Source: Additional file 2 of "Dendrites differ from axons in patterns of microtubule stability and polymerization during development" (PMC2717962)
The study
The authors culture hippocampal neurons from embryonic day 18 rats and compare microtubule stability (antibody staining of fixed cells) and microtubule polymerization (live imaging) in axons and dendrites at different ages in culture.

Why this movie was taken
It is an early time point in the live-imaging series. It shows one segment of a dendrite from a neuron 1 day in vitro, when dendrites are still immature processes. No drug treatment is described for it. The neuron expresses EB1-GFP (shown in grey), a protein that binds the plus-ends of microtubules while they are growing, so a growing end can appear as a small bright moving spot, called a comet; unbound EB1-GFP gives a diffuse background. Single panel, single focal plane; the cell body lies toward the left and the dendrite tip toward the right. 31 frames. The exact interval is not given for this movie (the methods list exposures of 600 ms to 1 s, over 30 s to 2 min). No clock or scale bar.

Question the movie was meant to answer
Where along a young dendrite do microtubules polymerize, if at all, and in which direction?

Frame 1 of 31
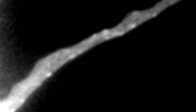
This young dendrite is probably building its microtubule array along its whole length, though a single frame cannot yet prove it. Microtubules support the shaft and carry motor-driven cargo, and each grows mainly by adding GTP-tubulin at its plus-end. EB1 recognises the freshly added lattice there and lets go within seconds as the GTP is hydrolysed, so an EB1-GFP comet marks a growing end and its travel gives that microtubule's polarity. A paused or shrinking end loses its comet, and stable lattice stays mostly unmarked.

In other work, mature mammalian dendrites contain microtubules of both orientations, whereas axons are almost uniformly plus-end-out; in immature processes the plus-end-out orientation dominates. The movie therefore tests where growth occurs in a 1-day dendrite, and whether it runs toward the tip, the cell body or both.

Here unbound EB1-GFP fills the shaft, strongest toward the cell body, where the thicker process holds more cytoplasm in the light path. Several compact EB1-GFP spots stand out above it: one at the margin of the proximal shaft, a group midway, and others at and beyond the distal swelling. These are candidate growing plus-ends, but static EB1-GFP aggregates or locally thicker cytoplasm could look the same; only directed movement will distinguish them.

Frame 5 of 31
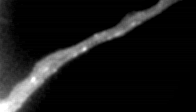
Microtubules are probably starting, sustaining and ending growth at separate sites along this dendrite, with the clearest growth directed toward the tip. The EB1-GFP spot on the proximal margin creeps distally in small steps and dims, as expected if a plus-end-out microtubule is growing slowly and its GTP-tubulin cap is thinning.

Two bright spots appear by frame 4, one in the proximal shaft and one in the narrower middle, and each edges distally by frame 5. A paused microtubule resuming growth, or a new one nucleating, would recruit EB1 this way; an end rising into the focal plane would look similar. Two frames give only a tentative direction.

The upper midshaft spot barely moves before fading, so it may mark an end that stalled and lost its cap. The spot in the distal swelling stays almost in place, making a paused end or EB1-GFP aggregate more likely than sustained growth. No comet runs clearly toward the cell body yet, though the interval is short.

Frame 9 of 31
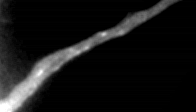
A microtubule in the proximal shaft now gives the clearest evidence of sustained, plus-end-out growth. Its EB1-GFP comet advances toward the tip in each frame, dimming and then brightening and stretching along the shaft by frame 9. That steady advance makes a static aggregate unlikely; the brightness changes may reflect a varying GTP-tubulin cap or a slight focus shift.

Neighbouring ends behave differently, as expected if each microtubule grows, pauses or shrinks largely independently. The spot just ahead of the comet makes no distal progress and fades, so that end probably stopped growing. The lower-margin end keeps growing outward at about half the leading comet's pace, although its signal weakens by frame 9. The bright midshaft end stalls for about three frames before edging outward, a dimmer end behind it also creeps distally, and the spot at the neck of the swelling inches the same way.

Growth reaches the swelling too. The nearly static spot there is lost by frame 6, and a comet farther out, which may be that end or another, moves distally through frame 8 as it fades.

A spot appears on the upper midshaft margin at frame 8 and brightens by frame 9 slightly nearer the cell body. This is a first hint of an inward-growing, minus-end-out microtubule, but two frames are not a sustained run.

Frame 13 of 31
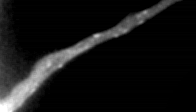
The dendrite now appears to be polymerizing microtubules in both directions, so its array probably already has mixed polarity at 1 day. The EB1-GFP spot that brightened on the upper midshaft margin moves toward the cell body in every frame at a fairly even pace and stays compact. Its pace is close to that of the proximal outward comet, as expected of a minus-end-out microtubule growing inward; an aggregate carried by a motor, or a microtubule sliding inward, is less likely but not excluded. In other work, most emerging hippocampal neurites also contain both orientations, with growth mostly outward [PMC12718633].

Outward growth continues. The proximal comet advances through frame 11 and then dims; a spot a larger step ahead at frames 12 and 13 may be the same end or another. The lower-margin end fades and brightens while its position keeps advancing, so it probably grew without pausing as its cap or focus varied. At midshaft the leading end stops and dims, whereas the one behind it advances before also fading by frame 13.

Around the swelling, a second spot trails the one at the neck, both creeping outward. At its far end a spot on the upper side edges outward from frame 10, and another on the lower margin does so by frame 13, so polymerization is not confined to the proximal shaft.

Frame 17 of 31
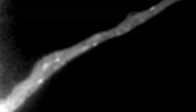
Outward growth now dominates, with several microtubules polymerizing side by side in the wide proximal shaft. A new EB1-GFP comet appears there at frame 14, brightens and elongates by frame 15, then edges toward the tip, while the end ahead of it advances after a brief dimming. The lower-margin end visible since the first frame still creeps outward at its usual pace, so at least one microtubule grows persistently rather than in a short burst. From frame 15 another comet moves outward along the lower margin nearer the cell body. Their closeness suggests local nucleation or rescue of existing ends, perhaps where microtubules are plentiful, though ends rising into focus would look alike.

The inward-growing end loses its bright comet by frame 14, leaving only a faint, nearly stationary patch, so it probably paused or underwent catastrophe. That would not change its polarity, but my mixed-polarity reading still rests on this one run.

Farther out, the midshaft end that had faded lights up again and creeps distally, and the end at the swelling's neck advances slightly, then fades. The comet at the swelling's far upper side stretches along the shaft in frames 14 to 16 and is compact beyond the swelling by frame 17, probably one plus-end-out microtubule growing into the distal shaft.

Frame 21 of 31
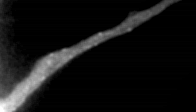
The dendrite keeps polymerizing mostly toward its tip, through a mixture of short growth episodes and a few persistent ones. In the wide proximal shaft, the leading interior EB1-GFP comet edges outward until frame 19, then disappears. Beside it, the lower-margin end followed since the start advances through frame 20; a dimmer spot a larger step ahead at frame 21 may be the same end or another. The bright elongated comet behind them fades almost at once, and the one nearest the cell body vanishes, so their caps probably decayed. Spots appearing slightly ahead of both by frame 20 could be the same microtubules resuming growth, new ends, or ends returning to focus.

Beyond the swelling, the comet that grew out from its far side keeps moving outward through frame 19 as it stretches and dims, confirming plus-end-out growth in the distal shaft. A new spot on the swelling's lower margin barely moves.

Two spots appear on the upper proximal margin. One edges outward, whereas the more distal one shifts toward the cell body in each frame from 19 to 21. This is a second candidate for a minus-end-out microtubule, fainter and slower than the first.

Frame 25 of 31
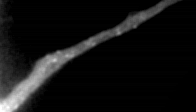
Microtubule ends in the wide proximal shaft now switch between near-pause and outward growth. The interior EB1-GFP comet barely moves through frame 23, stretches along the shaft at frame 24 and steps clearly toward the tip by frame 25, as expected if a plus-end-out microtubule resumed growth and rebuilt its GTP-tubulin cap. Just ahead, another end advances slowly from frame 22, brightening by frame 24. Along the upper margin, one newly visible end edges outward and then dims. The lower-margin end nearest the cell body makes no progress and fades, so it probably stopped.

The second inward-moving end on the upper margin steps toward the cell body again at frame 22, then fades. Its steps from frame 19 to 22 all run inward, so it moderately supports mixed polarity, although the run is short.

Growth also continues distally: an upper midshaft end creeps outward before vanishing, and the swelling's lower-margin spot disappears, then returns farther out, perhaps the same microtubule resuming. New spots at the neck and midshaft have no clear direction.

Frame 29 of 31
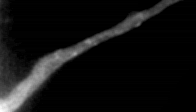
Plus-end-out growth now shows most clearly along the distal half of the dendrite, while the wide proximal shaft quiets. The EB1-GFP comet at the neck of the swelling, whose direction I had left open, steps outward at an even pace through frame 28 and then fades, probably because that end lost its cap. The swelling's lower-margin comet is nearly still until frame 27, then advances distally over two frames, as expected if a paused microtubule resumed growth.

In the proximal shaft, the interior comet dims and creeps outward, so its microtubule has probably slowed after its step at frame 25, though a focus shift could also dim it. The end ahead advances haltingly and is brighter by frame 29, while the upper-margin end disappears.

An EB1-GFP spot brightens on the upper midshaft and shifts slightly toward the cell body by frame 28, but does not continue. It could be a brief inward-growing or stalled end, so it does not strengthen the case for mixed polarity.

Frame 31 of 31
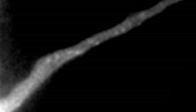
Microtubule ends light up again in the wide proximal shaft as others lose their caps, so the quieting I described there was only brief. New EB1-GFP spots flank the nearly stationary interior comet by frame 31, perhaps rescues, new growth or ends entering focus; one frame gives them no direction. The end ahead, near the lower margin, steps outward at frame 30, then almost stalls.

At midshaft, a lower-margin end creeps distally and brightens, while the upper spot edges outward before fading, weakening its earlier hint of inward growth. The swelling's lower-margin comet advances once more, then nearly disappears, probably as its GTP-tubulin cap decays. On the upper side of the swelling's far end a spot is bright at frame 30 and dimmer at 31, with little travel, so it could be a paused end. A pair of spots nearer the neck shows little clear travel.

Overall, microtubules polymerize along this 1-day dendrite in unsynchronised episodes, some brief and some lasting much of the movie, mostly toward the tip. One clear inward run and one shorter, fainter run suggest some minus-end-out microtubules, but one short movie cannot establish their proportion.

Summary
Growing microtubules renew this young dendrite's array from the wide proximal shaft to beyond the distal swelling. EB1-GFP binds each plus-end while its recently added tubulin persists, then leaves when growth stops, so comets report growth episodes. Stable microtubules remain mostly unseen.

A lower-margin end in the proximal shaft grew slowly and steadily toward the tip through frames 1–20, and a brighter comet near it advanced about twice as fast in frames 4–11. From frame 8 to 13, one upper midshaft comet instead travelled toward the cell body, then lost its bright signal by frame 14. In frames 10–19 another end probably grew outward from the swelling's far side into the distal shaft. In frames 14–21, several neighbouring proximal ends grew outward and faded at different times. In frames 19–22 a fainter upper-margin spot in the proximal shaft moved inward. An interior proximal end nearly paused, then stepped outward by frame 25; an end at the swelling's neck advanced through frame 28. New spots were still appearing at frame 31. Ends therefore grow, pause and stop largely independently, although focus changes could mimic some appearances and losses, and the overall signal fades by about 30%, which dims later comets. Without a frame interval or scale, absolute growth speeds cannot be calculated.

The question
The movie answers this largely for this segment. Microtubules polymerize in the proximal shaft (frames 1–25), at midshaft (frames 4–21), in and around the swelling (frames 6–8 and 25–29) and beyond it (frames 17–19), so growth is not confined to one end. Direction is mostly toward the tip: the bright spots as a whole shift outward over time in the proximal, middle and distal parts alike. Growth toward the cell body rests on one clear run (frames 8–13) and one shorter, fainter run (frames 19–22); the hint at frames 25–28 was not sustained. Some minus-end-out microtubules are therefore likely, in line with other work on young hippocampal neurites [PMC12718633], but one dendrite, short tracks and a single focal plane cannot establish their proportion or show that this is typical at 1 day.

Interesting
1. Comets repeatedly appear in the wide proximal shaft and near the swelling's neck. These could be local rescue or nucleation sites, or simply places with more microtubules in focus. Confidence is low to moderate. Mapping comet starts in many dendrites alongside total tubulin, γ-tubulin and CLASP, then depleting γ-tubulin or CLASP, would test this.

2. The distal swelling and the upper midshaft bulge flatten, narrowing by roughly 15%, the swelling mostly within the first nine frames and the bulge by about frame 18. Cargo or membrane may have moved, or cortical actin may have remodelled. Confidence is moderate, because the distal shaft also thins later and fades; the cause is unknown. Imaging EB1 with membrane, organelle and actin markers, then perturbing actin, would distinguish these.

3. The first inward-moving comet stays compact and evenly paced, close to the speed of the fastest outward comet, then fades to a nearly stationary patch. This fits a minus-end-out microtubule that stopped, but a microtubule sliding inward could also carry a comet. Confidence is moderate. Tracking EB1 against photoactivated or speckled tubulin would separate growth from sliding, and low-dose nocodazole should suppress growth-driven comets.

